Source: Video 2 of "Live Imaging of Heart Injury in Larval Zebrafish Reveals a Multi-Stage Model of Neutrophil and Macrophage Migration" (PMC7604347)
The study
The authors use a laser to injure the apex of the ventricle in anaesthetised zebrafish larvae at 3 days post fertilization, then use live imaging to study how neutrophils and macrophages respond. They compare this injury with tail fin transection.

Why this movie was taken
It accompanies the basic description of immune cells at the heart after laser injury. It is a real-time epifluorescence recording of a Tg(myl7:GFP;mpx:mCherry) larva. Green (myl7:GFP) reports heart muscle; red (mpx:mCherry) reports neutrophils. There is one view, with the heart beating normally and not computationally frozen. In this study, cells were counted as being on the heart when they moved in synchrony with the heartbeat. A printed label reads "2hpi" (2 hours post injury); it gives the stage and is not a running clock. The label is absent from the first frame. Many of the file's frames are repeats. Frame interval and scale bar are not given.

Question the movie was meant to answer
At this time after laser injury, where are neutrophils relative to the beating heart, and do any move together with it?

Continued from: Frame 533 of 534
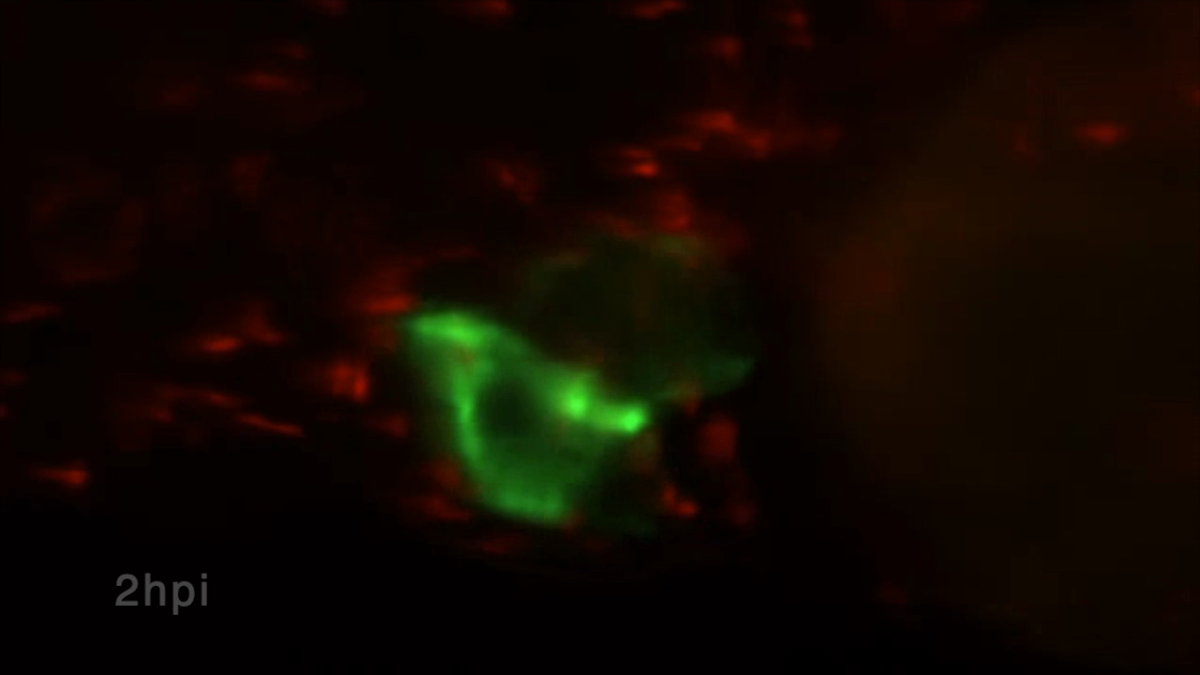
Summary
The larval heart is a two-chambered pump, and here it shares its surroundings with many mpx:mCherry neutrophils. Until about frame 122 the file holds one image, so beating can be judged only afterwards. From then to the end, all at the stage labelled 2 hours post injury, the atrium and ventricle alternate for about 31 regular beats, one every 13 file frames; real time per beat is unknown. The ventricular lumen narrows while the atrium is broad, then the atrium condenses as the ventricle refills. The injury therefore left enough working muscle for coordinated contraction. A few neutrophils lie beside a dim, interrupted stretch of myl7:GFP wall, the presumed wound, and many more lie around the heart and in the head. The apical cluster makes a small excursion in each beat, outward with filling and inward with contraction, while most nearby neutrophils barely move.

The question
The movie largely answers it. Location: a few neutrophils sit at the lasered apex, as the authors' arrowhead marks, and remain there to the end, while most others surround the heart. Movement: the apical cluster travels about a quarter as far as the outflow corner and a little over half as far as the ventral wall, locked to the beat throughout. The round neutrophil toward the yolk shows almost no beat-locked movement. By the authors' criterion, synchrony with the heartbeat, the cluster counts as on the heart; the same group uses this rule in later work (PMC8601713). Locally tugged pericardium could still look similar. Recruitment itself cannot be shown here, but in the study's time-lapse of another injured larva few neutrophils are near the apex at 1 hour and a cluster has gathered there by about 3 hours.

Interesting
The apical cluster lags the bright wall, staying outward as contraction begins. The injured apex may be carried passively by surviving muscle (moderate to low confidence; there are only four or five distinct images per beat, and the two labels may not be recorded at exactly the same instant). The authors' companion movie of a lasered heart is described as lacking contraction at the apex. Phase-gated light-sheet imaging of neutrophil and wall displacement, in injured and uninjured larvae, would test this.

The dim apical wall neither brightens nor fades. The study's uninjured heart has a continuous muscular lobe there, so this is probably the wound (moderate confidence); it could contain dead cardiomyocytes or stunned ones that have lost signal, and tilt or focus may contribute. A cell-death dye, a calcium reporter in muscle and imaging before and after the laser would separate these.

A faint mpx:mCherry spot appears over the yolk, beside a bright cell, at about frame 455 and stays for some six beats to the end. A cell flowing freely in blood would probably have passed sooner, so a slow or arrested neutrophil, or a focus or compression effect, is more likely (very low confidence). Fast imaging with a vessel reporter, then photoconverting such cells, would test whether they reach the wound.

